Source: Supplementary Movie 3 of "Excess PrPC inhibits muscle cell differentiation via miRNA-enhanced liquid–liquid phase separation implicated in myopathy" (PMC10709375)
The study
The authors study the cellular prion protein (PrPC) in skeletal muscle cells, using the mouse myoblast line C2C12. They ask whether PrPC and certain microRNAs interact, and whether this affects the formation of liquid-like protein droplets (phase separation) in living cells.

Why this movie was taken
It is a comparison condition, with cells stably expressing the red fluorescent protein mCherry alone, not fused to PrPC. They were transfected with FAM-labelled microRNA (green; the methods name miR-214-3p, 10 µM), and live imaging began about 30 min later on a confocal microscope (Airyscan, 63x oil objective). Three panels show the same field: left, mCherry (red); middle, FAM-labelled microRNA (green); right, the two merged, where overlap would look yellow. The printed clock runs from 0 to about 3 min 30 s. Scale bar 5 µm. A white arrow stays at one place in each panel; the paper does not say what it marks.

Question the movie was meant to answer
How are mCherry and the microRNA distributed in the cell, and does either distribution change over time?

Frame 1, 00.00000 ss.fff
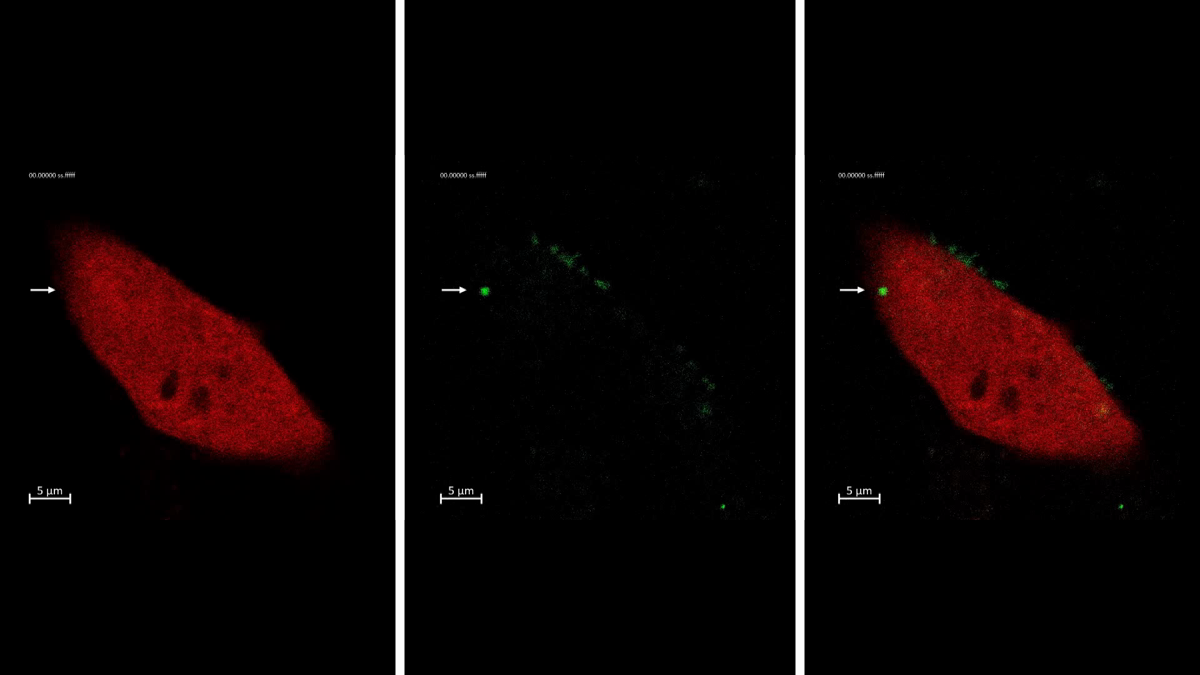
The cell is a C2C12 myoblast, a muscle precursor, making mCherry without PrPC. Free mCherry is a small, soluble protein of about 27 kDa that normally diffuses through the cytosol and passes nuclear pores. It has no known RNA-binding or condensate-forming domain, so it tests whether droplets need the PrPC part of the fusion. Transfected microRNA generally arrives in carrier complexes that stick to the plasma membrane and are endocytosed; only RNA that escapes the endosomes can meet cytosolic proteins.

At the start, mCherry fills the spindle-shaped cell almost evenly, with no bright droplets and no clear nuclear boundary, as expected if it has equilibrated between nucleus and cytosol. It is depleted from three areas clustered toward one end. Two keep about half to two-thirds of the surrounding signal, which suits nucleoli, since these slow and partly exclude such proteins; the deepest, teardrop-shaped one keeps only about a third, so a vacuole is as likely there. The FAM-microRNA is instead patchy: irregular clusters line one long edge of the cell, and a compact spot about 1 µm across lies at the opposite margin, by the arrow. mCherry is not concentrated at that spot, and another small spot lies off the cell, so these are probably carrier complexes or RNA aggregates, bound to the surface or just taken up. One optical plane cannot separate those two. A faint haze in the FAM channel over the cell could be a little RNA or autofluorescence.

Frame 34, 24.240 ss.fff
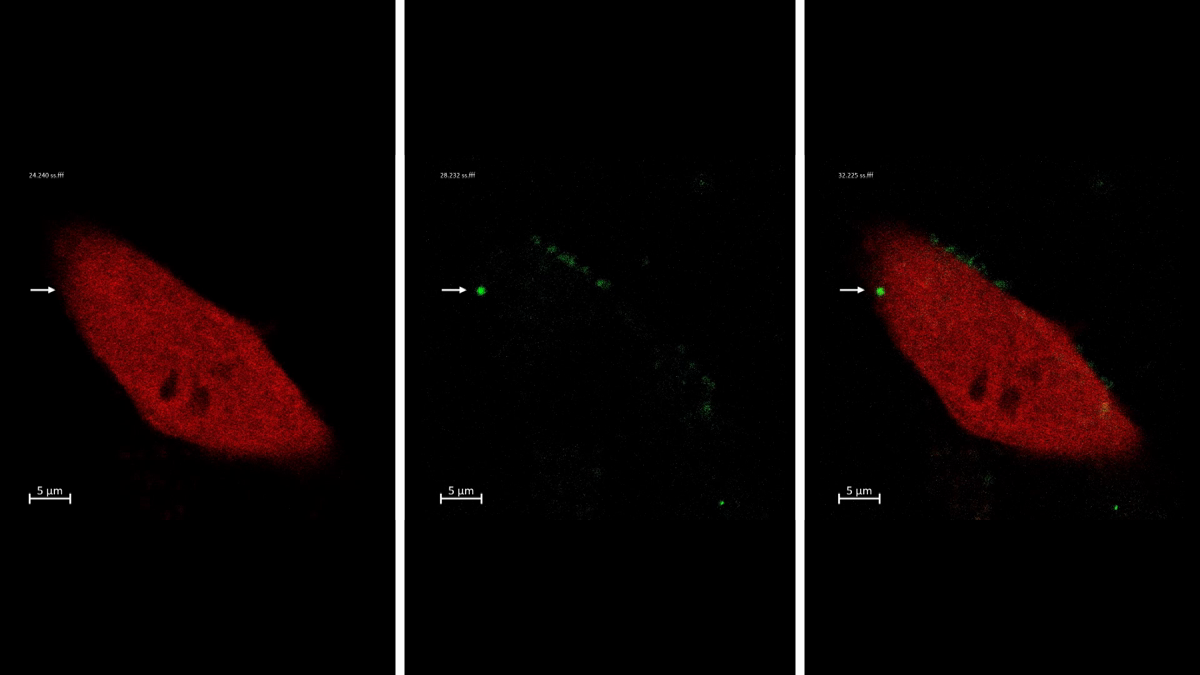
Over roughly the first half minute, mCherry stays dissolved: it still fills the myoblast almost evenly, and no bright droplet forms, at the FAM-microRNA spot or elsewhere. A free protein this small should mix across a cell within seconds, so the uniform signal is a maintained equilibrium. The mCherry-poor areas also persist, which fits nucleoli but does not exclude vacuoles.

The microRNA clusters hold their places along the cell edge, suggesting that they are tethered to the membrane or matrix. The compact spot by the arrow stays at the margin, shifting back and forth by only a few tenths of a micrometre. That looks like confined jitter rather than motor-driven transport, though it doesn't separate a surface complex from an endosome. Toward the opposite end, a faint FAM patch overlaps the cell, but mCherry is not enriched there, so the overlap is probably superposition rather than recruitment. The panels' clocks differ by several seconds, so tiny offsets between them mean little.

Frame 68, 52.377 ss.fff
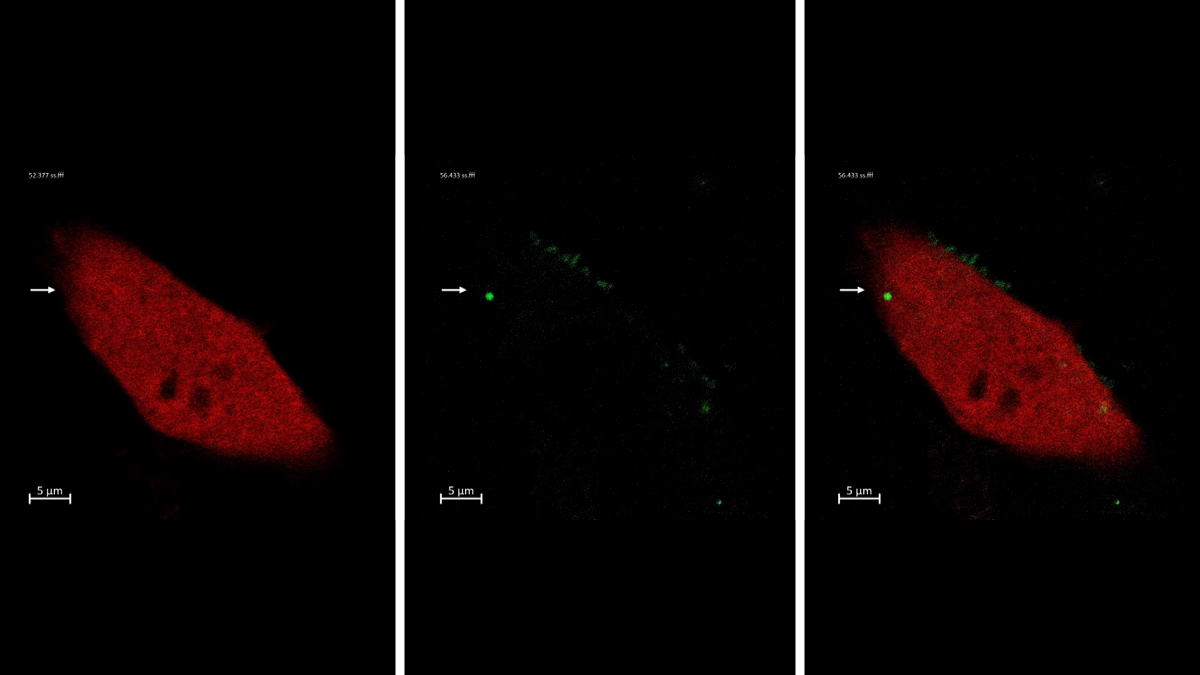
The FAM-microRNA particle by the arrow has made a short jump, part inward and part along the margin. It held near the margin until about 32 s, moved about 1.1 µm diagonally within about 4 s, going slightly deeper over the cell and away from the nearby tip, then stayed near its new position. This weakens my earlier reading of simple confined jitter. A run-and-pause step like this would fit an endosome briefly pulled by a motor, but one step doesn't prove transport. The mCherry-filled edge beside it shifts by no more than about 0.3 µm, so the particle was probably not carried by local membrane retraction; a surface complex hopping between tethers remains possible.

The particle stays compact, and mCherry is not enriched at either position, so moving over the cell body brings no visible recruitment. This fits RNA still enclosed or complexed, or mCherry simply not binding it. A second, much smaller FAM speck appears over the cell at about 36 s, just inside the more distant edge clusters, and stays within about 1 µm. It could be a complex taken up or one landing on the cell surface; mCherry does not gather there either.

From about 40 s the cell tip near the arrow draws out into a small mCherry-filled point, probably a local protrusion. The depleted areas persist, and the microRNA clusters keep their places along the opposite edge, so the particle's step was not a shift of the whole cell.

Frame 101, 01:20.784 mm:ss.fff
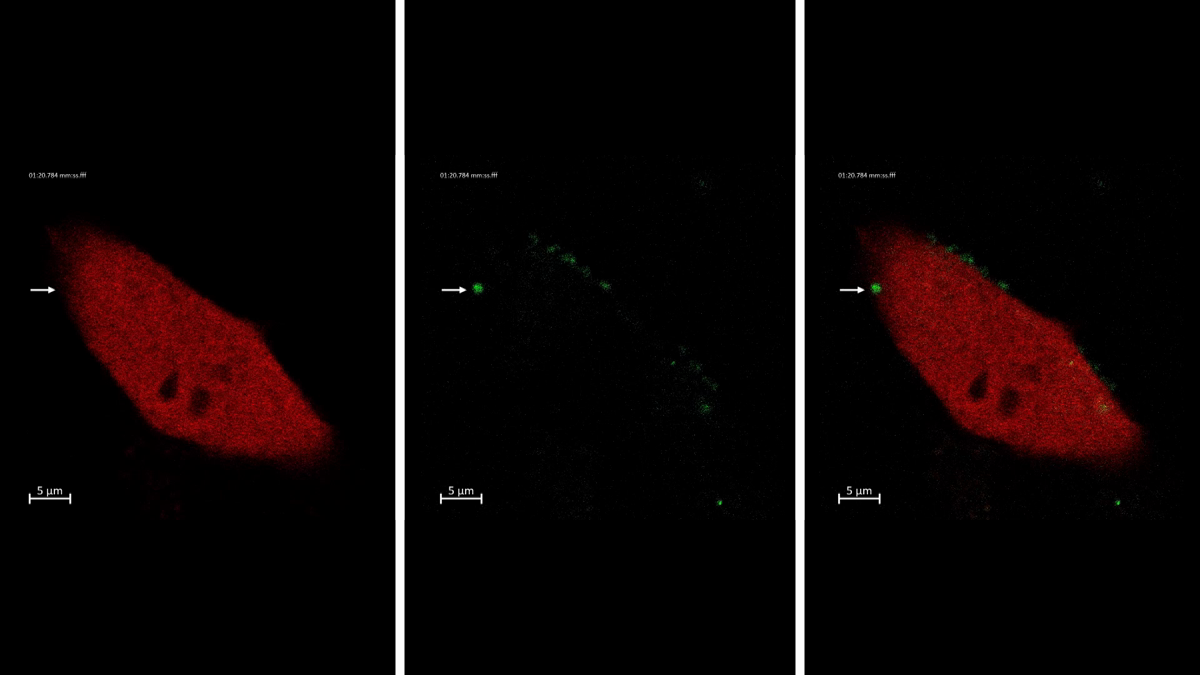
The FAM-microRNA particle reverses, so its earlier jump was not the start of steady delivery into the cell. At about 1:05 it first slides another 0.6 µm along the margin, away from the nearby tip. It then returns by about 2 µm between 1:08 and 1:21, of which 1.3 µm falls between 1:12 and 1:17, running outward and back toward the tip. An endosome switching between opposing motors could do this, but so could a surface complex on a flexible tether. The neighbouring mCherry edge shifts only by tenths of a micrometre, so the outline is not simply carrying the particle. It ends slightly farther out than it began, on the fringe where mCherry is only about a quarter of its level inside the cell, which favours a place at the surface.

The particle now looks broader and slightly lobed. Its peak falls but its total FAM signal does not, so the RNA is not being lost; two adjoining complexes, or a small change in focus, could explain the shape.

Throughout this excursion, mCherry remains dissolved and does not gather at the particle or at the small speck over the cell, which moves about 1 µm and pauses again. The depleted areas persist, the tip keeps its small point, and the microRNA clusters on the opposite edge keep their places, consistent with anchoring there.

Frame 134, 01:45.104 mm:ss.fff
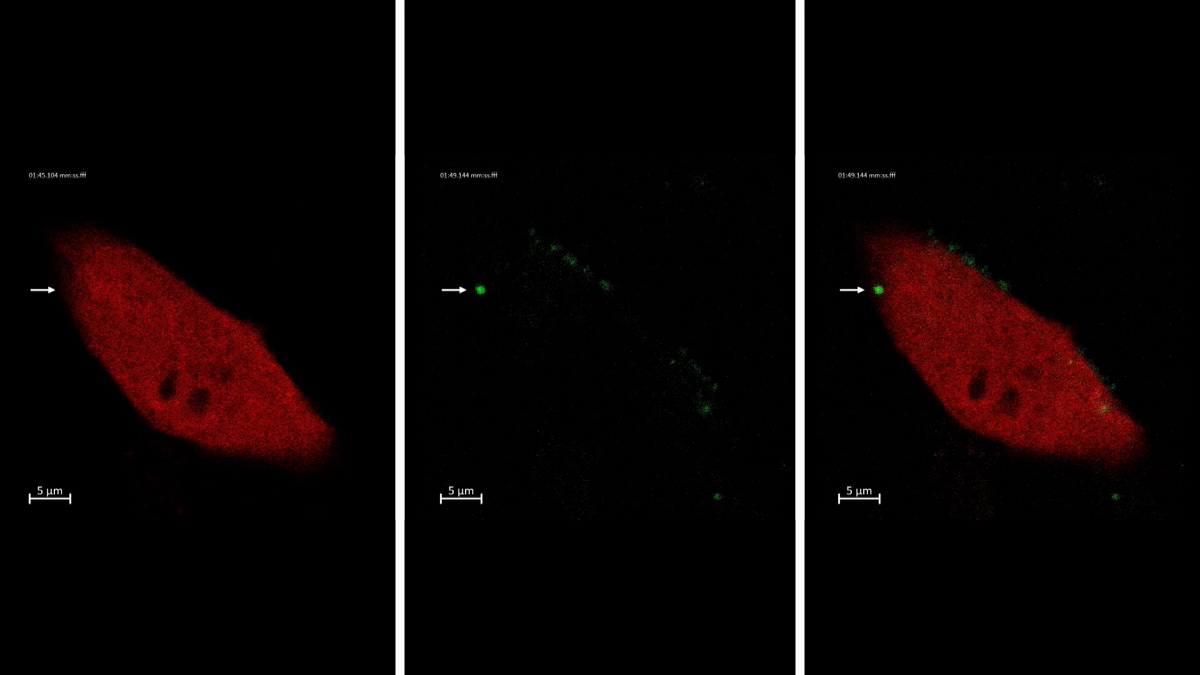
The FAM-microRNA particle has settled at the myoblast margin: for nearly half a minute after its outward swing it shifts by only about 0.4 µm, with no second inward run. Its slightly lobed outline becomes compact and bright again with its total FAM signal unchanged. The earlier broadening was therefore probably a change of focus or orientation rather than RNA release or lasting separation into two complexes. Being held at the edge suits a surface-tethered complex, but a paused peripheral endosome remains possible.

The small FAM spot off the cell gives a useful comparison. It drifts about 0.7 µm toward the cell and dims near the end, perhaps leaving the focal plane. If it is outside any cell, as it appears, submicrometre movement here needs no intracellular motor, which further weakens the case for transport.

The microRNA clusters on the opposite edge stay anchored, but those nearest the tip have lost about a third of their FAM signal since the start, a steady decline. The arrowed particle has not dimmed under the same illumination, so uniform bleaching is not enough. A focus shift, RNA leaving, or uptake into acidifying endosomes could contribute, since FAM dims at acidic pH (PMC2823659).

The tip's small point relaxes after about 1:21. mCherry stays dispersed around the same depleted areas and forms no droplet at the particle, even with prolonged proximity.

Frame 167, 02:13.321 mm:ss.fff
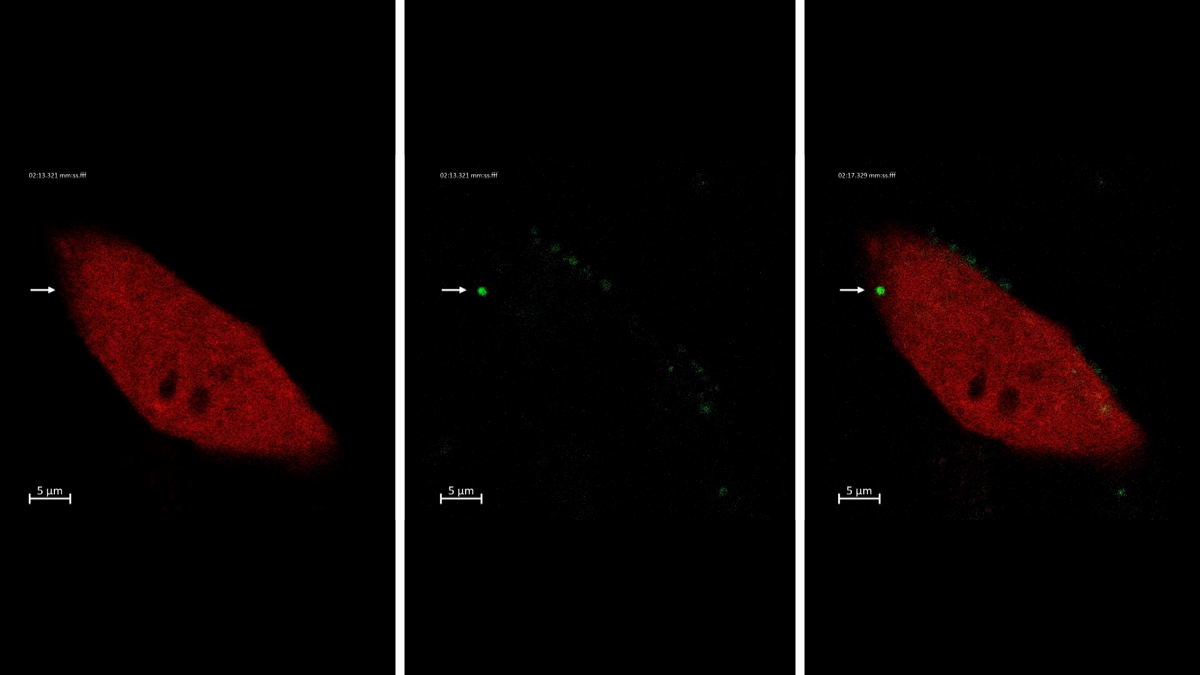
The FAM-microRNA particle by the arrow stays held at the myoblast margin: it moves about 0.7 µm, diagonally inward and along the margin, by 2:05, largely returns, and remains compact. Such small reversals fit a tether better than sustained motor transport, although a docked endosome could move in the same way.

The small speck over the cell makes a similar excursion, jumping about 1.6 µm by 1:57 and returning by 2:13. RNA complexes outside the cell behave differently. A FAM particle appears beyond the cell tip nearest the arrow at about 2:05 and is gone by 2:09, probably a loose complex crossing the focal plane. The off-cell spot near the opposite tip shifts about 1 µm toward it by 1:57, then mostly holds its place while dimming and brightening. Its dimming therefore did not mean it had left for good; bobbing through focus is likely. MicroRNA clusters along the cell edge hardly move, so attachment at the cell probably restrains them, though they go on fading.

The myoblast's own margin is active on a small scale. From about 2:01 a brighter mCherry fold forms just inside the tip near the arrow, probably a ruffle thickening the cell locally, and the fine spur that stood out from the long edge at the start has faded away, through withdrawal or a change of focus.

Away from that fold mCherry remains evenly dissolved around its persistent depleted areas, with no enrichment at the arrowed particle and no droplets. More than two minutes of proximity has produced no detectable co-condensation.

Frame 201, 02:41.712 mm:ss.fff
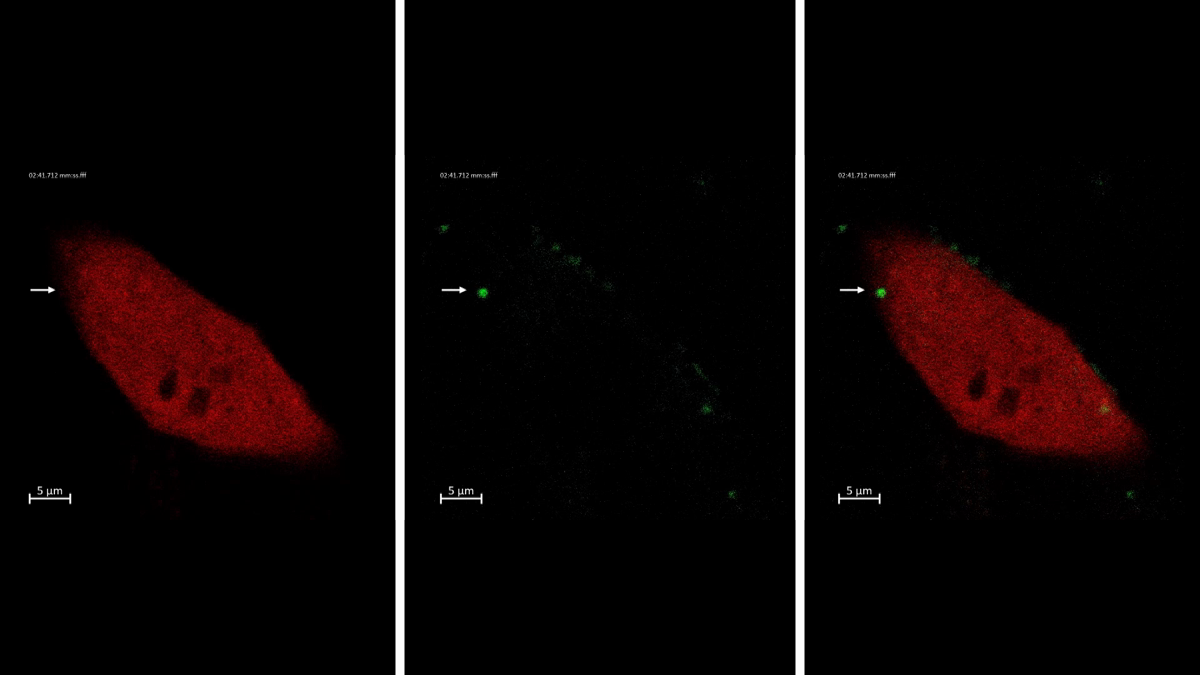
The FAM-microRNA complexes split more clearly into free and restrained populations. A compact particle, perhaps the one glimpsed earlier, appears outside the myoblast near the arrowed margin at about 2:21. It wanders roughly 7 µm past the cell tip by 2:38, in uneven steps of up to almost 3 µm per 4 s, then turns back by about 1.7 µm. Brownian motion of a loose, roughly micrometre-sized complex in medium could produce this, perhaps with some flow. A second, bright complex well away from the cell appears at 2:29, fades by 2:33 and is gone by 2:38, so it probably crossed the focal plane.

The arrowed particle moves only about 0.3 µm over the same period, so the cell must be restraining it, at its surface or in a peripheral endosome. The off-cell spot near the opposite tip is intermediate, creeping about 1 µm outward, which suggests a loose attachment.

mCherry stays dissolved and forms no droplet, including at the faint FAM patch overlapping the cell.

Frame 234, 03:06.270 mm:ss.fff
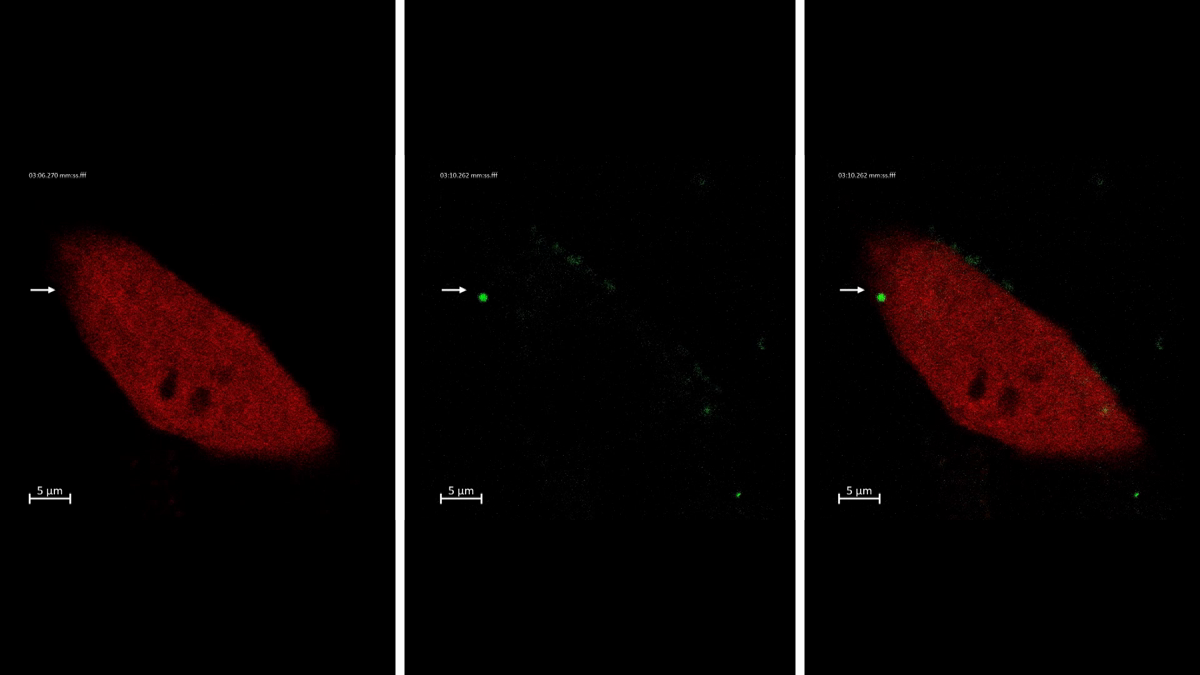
The myoblast still holds the arrowed FAM-microRNA complex at its margin, and the complex now creeps along the edge rather than inward. It stays nearly still until about 2:54, then shifts roughly 0.5 µm away from the nearby cell tip, mostly by 3:02, while the mCherry-filled outline hardly changes. Lateral slippage of a surface complex between membrane attachments could do this, but a peripheral endosome remains possible. The particle becomes smaller and brighter, probably through sharper focus, since tighter packing of the RNA cannot be distinguished from it.

The wandering complex beyond that tip moves about 2 µm toward the cell by 2:45. At 2:50 only a faint blur remains, close beside the tip, and by 2:54 it is gone. It may have touched the cell while passing out of focus, but no lasting docking is seen. The off-cell spot near the opposite tip creeps less than 1 µm outward, mainly before 2:50, then holds and sharpens, which fits loose attachment. The small speck over the cell fades after about 2:58, through loss of focus, bleaching or disassembly.

The clusters along the long edge keep their places but continue to dim; those nearest the tip now carry about half their starting FAM signal, while the arrowed particle has not dimmed. mCherry remains dissolved, with no enrichment at FAM sites.

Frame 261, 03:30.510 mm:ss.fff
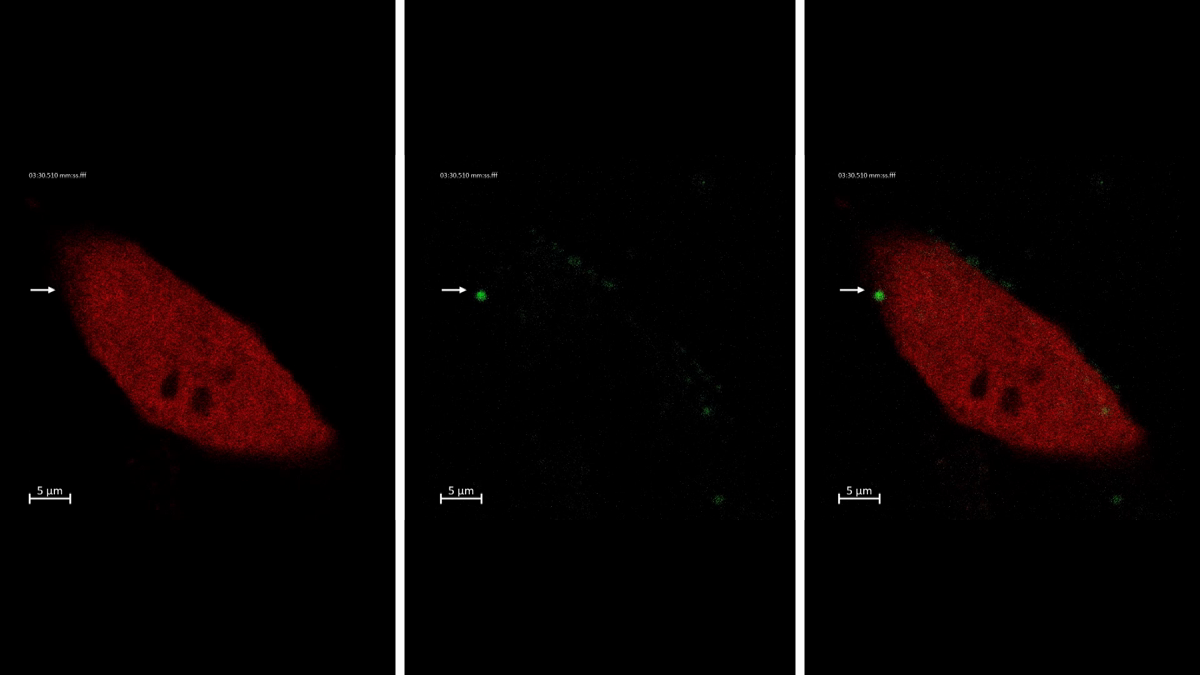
The off-cell FAM-microRNA complex near the opposite tip now loses its hold. It slides about 2.4 µm alongside the cell, nearly half of it by 3:14, and dims and blurs after about 3:18, probably drifting out of focus. I called it loosely attached; it was more likely on a slack tether or only briefly stuck. Loose complexes keep passing, as expected for RNA diffusing in the medium: a faint patch off the long edge at 3:10, one about 3 µm outside the arrowed margin at 3:14, gone by 3:18, and another well beyond the nearby tip at 3:18 to 3:22.

The myoblast still holds the arrowed complex, which creeps another 0.4 µm away from the tip and then slips back about 0.6 µm between 3:18 and 3:22. The edge clusters and the patch over the cell stay put, but the clusters nearest the tip end with less than half their starting FAM signal, while the arrowed complex has not dimmed.

From about 3:18 a small mCherry-containing body, roughly 1 µm across, emerges about 5 µm beyond that tip and brightens to about a sixth of the cell's level. It is separate from the cell in this plane and carries no detectable FAM. It is probably the end of a thin cell process rising into focus, or a shed fragment, rather than a droplet formed in the cytosol.

Inside the cell, mCherry ends as dissolved as it began, dimmer by about a fifth, probably from bleaching, with the same depleted areas and no droplets. mCherry alone therefore shows no condensation here. The FAM haze over the cell falls rather than rises, so there is no sign of RNA release, and contact of mCherry with free microRNA was probably limited.

